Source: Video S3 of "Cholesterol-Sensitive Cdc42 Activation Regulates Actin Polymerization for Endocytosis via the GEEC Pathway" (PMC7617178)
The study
The authors use FRαTb cells (CHO cells expressing a GPI-anchored folate receptor) to study uptake of GPI-anchored proteins and fluid, and use TIRF microscopy to follow single GFP-tagged molecules, such as the GTPase Cdc42, at or near the plasma membrane.

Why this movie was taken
It is a control for the single-molecule imaging, using GFP not fused to any other protein. Left panel: GFP from a dilute solution settled on an acid-cleaned glass coverslip, with no cell. Right panel: GFP expressed in the cytosol of an FRαTb cell. White signal is GFP fluorescence. TIRF (488 nm laser) excites only about the first 100 nm above the glass. Recorded at 12 frames per second (about 83 ms apart, 10 ms exposure), displayed at 2 per second. The opening frame is a title card with panel labels. White circles are drawn on by the authors; the legend does not explain them. Scale bar 2 µm.

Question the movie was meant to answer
How do the brightness, position and duration of single GFP spots behave over time on glass and in a cell?

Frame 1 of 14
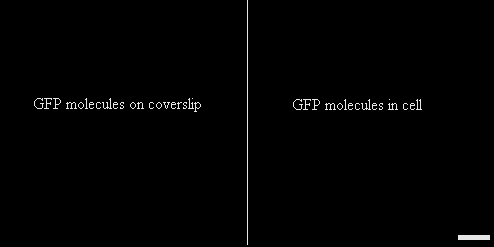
The system is GFP by itself, a soluble barrel-shaped protein of about 27 kDa with no lipid anchor and no known partner at the plasma membrane. It is compared in two settings: stuck to bare, acid-cleaned glass, and free in the cytosol of a CHO cell expressing the GPI-anchored folate receptor. On glass, an adsorbed molecule should stay put and emit until its chromophore blinks or bleaches, usually in a single step if it is one molecule. In cytosol, other work puts GFP diffusion at tens of µm²/s, so a free molecule would cross the roughly 100 nm TIRF layer in under a millisecond and move about a micrometre sideways during one 10 ms exposure. It should therefore blur into haze, and a sharp spot in the cell would suggest GFP briefly slowed or held near the membrane or glass.

That gives the baseline for GFP-Cdc42, a prenylated GTPase that cycles between cytosol and membrane. If its spots outlast those of GFP alone, Cdc42 rather than the tag is probably holding them there, provided bleaching is accounted for.

This frame is only the title card naming the two conditions, so no GFP is visible yet, and the molecules' brightness, position and lifetime are still unknown.

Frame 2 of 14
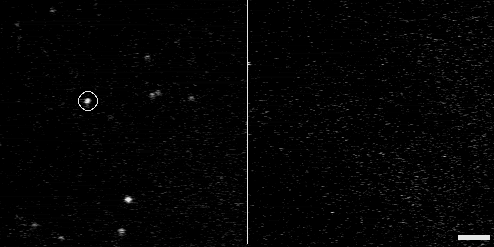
GFP stuck to glass is held still enough for its photons to pile up in one place, while GFP in the cytosol is not visibly held anywhere at this moment. On the coverslip, roughly ten compact spots stand out, each a few tenths of a micrometre wide, as expected for a point emitter blurred by diffraction. Two are much brighter than the rest, including the circled one. Adsorbed molecules probably differ in dipole orientation and in how much of the exposure they spend in a dark state, but the brightest could also be two or more GFPs together. Only stepwise loss of signal would separate these.

In the cell, no comparable spot appears, only fine grain, between two and three times as dense as on the glass. The excess fits cytosolic GFP moving too fast to register as a spot, though autofluorescence or a different background could also produce it. The grain thickens toward the same side on bare glass as in the cell, so that gradient probably comes from illumination or camera rather than from where GFP lies in the cytosol. One frame gives no lifetimes yet.

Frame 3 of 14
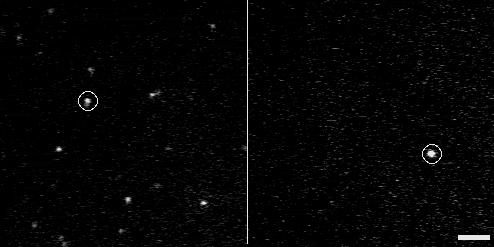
In the cell, a GFP has become slow enough to register: a compact spot, circled by the authors, sits where there was only grain one frame (about 83 ms) earlier. To stay this sharp through a 10 ms exposure, it must be moving at roughly 1 µm²/s or less, at least ten times slower than free cytosolic GFP. It was probably caught briefly by the inner membrane face or cortex, though an already immobile GFP leaving a dark state would look the same. The spot gives at least 1.7 times the light of the brightest GFP on glass in this exposure, so a small cluster or autofluorescent particle is also possible.

On glass, the circled GFP keeps its position and its brightness, while the other bright one stays put but loses about 40% of its signal without a clean step to zero. Several spots have appeared and others have gone within the same interval, suggesting blinking, or landing and detachment from solution, alongside bleaching. Spot duration on glass therefore need not equal bleaching time.

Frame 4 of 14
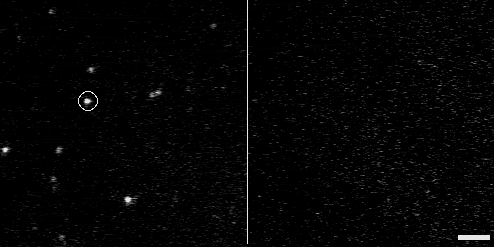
The GFP held near the cell membrane has lost its hold or gone dark: its spot vanished completely within one 83 ms interval, with no dimmer remnant or displaced spot nearby. It was seen in a single exposure, so its visible stay was under about 170 ms. Escape into the cytosol is probably the cause, since a freed GFP would leave the TIRF layer or blur almost at once, but bleaching or blinking would look the same. All-or-none loss weakens the earlier idea of a stationary cluster or autofluorescent particle, though one drifting out of the layer remains possible.

On glass, the circled GFP stays in place and bright for a third exposure. The other bright GFP, which had lost about 40% of its signal, is back to full strength at the same site, so that dimming was a reversible fluctuation rather than progressive bleaching. Several neighbours also persist, while one bright spot has gone and another has appeared. If laser power matched, adsorbed GFP can outlast this cellular visit, pointing to weak retention in the cell, but one event cannot settle it.

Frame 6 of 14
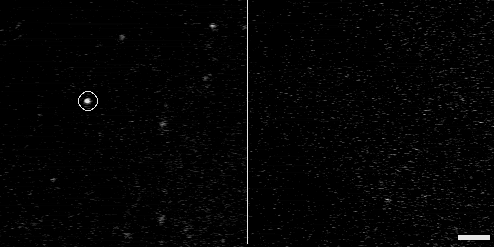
GFP held on glass can stay put and keep emitting for at least about 330 ms, but many of its neighbours do not. The circled molecule is now in its fifth consecutive exposure at the same position; it dimmed and then recovered, which cumulative bleaching cannot do. Brief dark states during the 10 ms exposure could explain this, as could two GFPs of which one blinks.

Around it, one bright GFP disappeared within a single 83 ms interval, and two more were lost by the next exposure, one of them after brightening. Others appeared, one lasting two exposures. Blinking, bleaching and exchange with solution are probably all at work. The authors' circled molecule is therefore likely a long-lived example, and since abrupt loss also happens without a cell, the cellular spot's disappearance is not by itself evidence of release.

In the cell, no clear spot returns; the faintest candidate barely exceeds the grain. Cytosolic GFP still shows no lasting hold near the membrane.

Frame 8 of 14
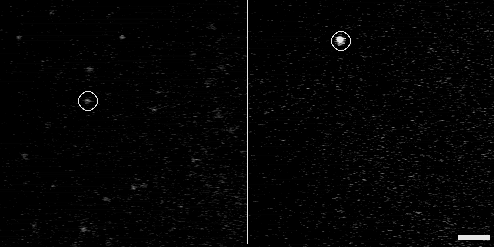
In the cell, another GFP has come to rest long enough to register. A compact spot appears within one 83 ms interval where the previous exposure showed only grain, so arrests like the earlier one recur but are rare. A brief catch at the membrane or cortex is probable, though recovery of an already held GFP from a dark state would look the same. This spot gives at least 1.5 times the light of any GFP seen on glass so far, which reopens the possibility of several GFPs together or an autofluorescent particle; its duration and manner of loss will help separate these.

On glass, the circled GFP is still in place in its seventh exposure, about 500 ms after it was first seen, but has fallen to about a third of its previous brightness. That could be a dark state or bleaching partway through the exposure, or loss of one of two GFPs. One neighbour persists throughout, while another bright GFP appeared for a single exposure, so brief visits are not unique to the cell.

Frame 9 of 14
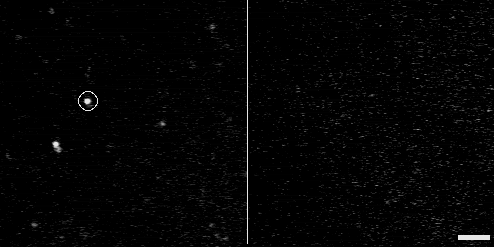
The second GFP to stop in the cell has also gone within one 83 ms interval, leaving neither a dimmer remnant nor a displaced spot nearby. Both cellular visits therefore lasted a single exposure, under about 170 ms each, which fits GFP having no stable binding site at the membrane. Release into the cytosol is the probable cause, though blinking or bleaching would look the same. Because this spot was so bright, its complete loss argues against several fixed GFPs bleaching independently, but a cluster or particle leaving the TIRF layer remains possible.

On glass, the circled GFP has returned to full brightness at the same position in its eighth exposure, about 580 ms after it was first seen. Its last dimming was thus reversible, probably a dark state, rather than the bleaching or permanent loss of one of two GFPs considered earlier. Nearby, a bright, two-lobed spot has appeared, probably two GFPs about 0.4 µm apart. Its weaker lobe lies within about 50 nm of a GFP that shone there earlier and then was lost for three exposures, so it is probably the same molecule back from a dark state; a loss on glass need not be bleaching. Several other spots vanished.

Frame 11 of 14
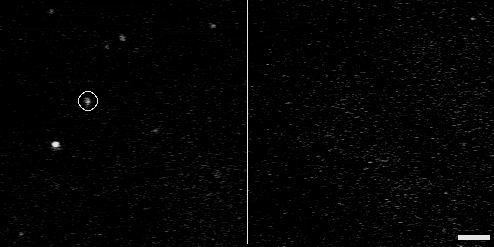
On glass, a close pair of GFPs has become one. The weaker lobe is already gone from its site in the first of these two exposures, and only a faint fringe remains directly beside the brighter lobe, which stays in place and bright for a third exposure. This supports two neighbouring molecules, one of which bleached, detached or went dark again.

The circled GFP holds its position into a tenth exposure, about 750 ms after it was first seen, but dims over two successive exposures to about half. A single molecule bleaching partway through an exposure would give only one intermediate frame, so dark-state flicker or a change in dipole orientation is more likely, though two GFPs remain possible. One distant neighbour nearly vanished and then recovered at the same site, as blinking predicts, while others lasted a single exposure.

In the cell, GFP stays unresolved except for one small, faint, uncircled speck near the edge of the field in the latest exposure, barely above the grain. It may be a weak catch or noise, so there is still no sign of lasting retention.

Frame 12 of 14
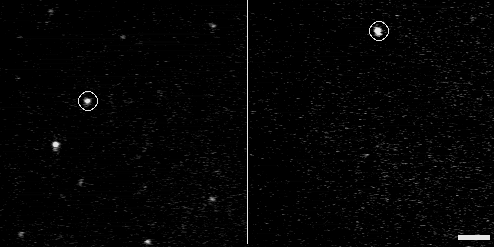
A third GFP signal has stopped near the cell membrane, at a site that held only grain 83 ms earlier. Such arrests therefore recur, but this is only the third clear one in eleven exposures. Transient trapping remains probable, yet this spot is larger and more ragged than the circled GFP on glass and gives at least 1.7 times its light. Motion during the exposure could broaden a single molecule but would also dilute its light, so several GFPs together or an autofluorescent particle must be considered. The faint speck from the previous exposure has gone, leaving no evidence of retention there.

On glass, the circled GFP brightens again in place in its eleventh exposure, about 830 ms after it was first seen, so the two-exposure dimming was also reversible and fits flicker. The bright lobe of the former pair persists for a fourth exposure; its faint fringe lies away from the partner's site, so the partner itself has not returned. Other GFPs appear or fade nearby, consistent with blinking or exchange.

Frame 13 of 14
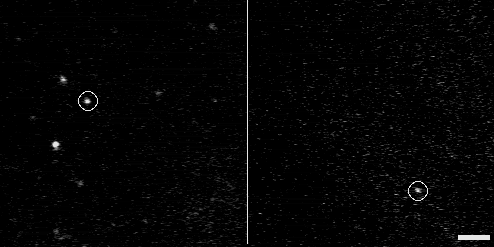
In the cell, one arrested GFP signal has been lost while another has been caught elsewhere. The large third spot vanished within 83 ms without a remnant, so all three completed visits lasted one exposure, again as expected without a stable membrane partner. The new spot lies about 10 µm away. Free GFP would typically spread only about 3 µm in that time (assuming roughly 25 µm²/s), so this is probably a different molecule. It is small and dim, close to the circled GFP on glass, making it the best candidate so far for one GFP briefly trapped; the larger spots may have been multiple emitters. A faint, uncircled speck from the previous exposure has also gone.

On glass, the circled GFP stays put in its twelfth exposure, about 920 ms after first being seen, and the bright survivor of the pair reaches its fifth. Several neighbours vanish and another appears, so long adsorption and brief visits still coexist there.

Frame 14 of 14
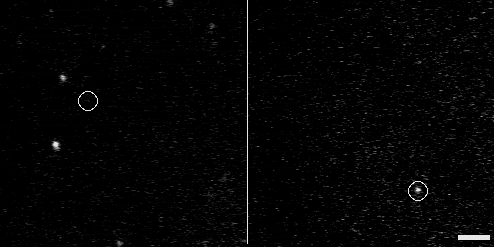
On glass, the circled GFP has finally gone dark, about 1 s after it was first seen and after twelve exposures at one site. Its earlier dimmings left some signal and reversed, but this time it falls from bright to background within one 83 ms interval. Such one-step loss favours a single GFP, since two would rarely vanish together. Bleaching is probable, but the movie ends too soon to exclude detachment or a longer dark state. The bright survivor of the pair persists, so the loss was local to that molecule.

In the cell, the small GFP spot remains within about 0.03 µm of its previous position, the first to last two exposures. That implies diffusion at least hundreds of times slower than free cytosolic GFP, so it was probably held at the membrane or cortex, or stuck nonspecifically. Not every cellular visit therefore ends within one exposure, but its full duration is unknown. With only four clear visits, three of them single-exposure, GFP alone is retained rarely and usually briefly.

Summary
GFP alone has no lipid anchor, so its signal depends on whether something slows it. On glass, adsorption holds GFP still enough to form a spot. The circled molecule kept one site for twelve exposures (0 to about 920 ms, counting from the first image), dimming and recovering several times, then fell to background in one step at about 1 s, probably by bleaching. The authors' supplement reports the same of their GFP on glass: large fluctuations, single-step loss, and bleaching times that depend on laser power. Its neighbours varied: some lasted several exposures and others only one, probably through blinking, bleaching and exchange with solution. One probably went dark for three exposures and returned at its old site.

In the cell, cytosolic GFP mostly moves too fast to resolve and left only grain. That grain is two to three times denser than on glass, but bare glass shows grain and the same side-to-side gradient, so only part of it can be cytosolic GFP. Clear spots appeared at about 80, 500 and 830 ms, each for a single exposure, and a smaller one at about 920 ms was still in place at 1 s. GFP therefore appears to be arrested near the membrane rarely and usually briefly, in line with the authors' legend, which gives one to two frames as the maximum. That is the baseline for GFP-Cdc42: longer-lasting spots would point to Cdc42's own interactions.

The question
Partly answered. On glass, GFP spots stay in place but fluctuate in brightness. The circled one persists through frames 2–13, drops to about a third in frame 8, recovers in frame 9 and is lost abruptly in frame 14; many neighbours are shorter-lived. In the cell, spots appear at scattered sites. Those in frames 3, 8 and 12 each last one exposure (under about 170 ms), while the one in frames 13–14 stays within about 0.03 µm and is cut off by the end. The three single-exposure spots give at least 1.4 times the light of the circled GFP at its brightest; the last gives slightly less light than the circled GFP typically does. These are lower limits for the bright spots, whose centres are saturated. Four cellular events and one selected long-lived molecule cannot give lifetime distributions. Single-molecule identity is best supported for the circled GFP on glass, and is uncertain in the cell.

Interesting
1. The three briefest cellular spots are larger and brighter than the circled GFP on glass, whereas the last resembles it. They may be several GFPs together or autofluorescent particles, although GFPs on glass also differ among themselves in brightness. Confidence is low to moderate. Image untransfected cells identically, and compare unsaturated integrated intensities with monomeric and tandem-dimer GFP.

2. GFP on glass dims and recovers at one site, and one spot probably returned within about 50 nm after three dark exposures. Dark states are the likely cause, and the authors attribute the fluctuations to light-driven changes in the chromophore; dipole reorientation, an unresolved pair or a second molecule landing there remains possible. Confidence is moderate for reversibility, low for mechanism. Blinking would split one long visit into several short ones. Vary laser power and polarization, and image continuously.

3. One GFP-sized spot in the cell stays put for two exposures although GFP has no known membrane partner. It could be trapped in the cortex, stuck nonspecifically, or two molecules seen in turn at one site. Confidence is low, from one event. Record longer and faster, measure many lifetimes, and test whether actin disruption or permeabilization that washes out cytosol changes how often such spots occur.

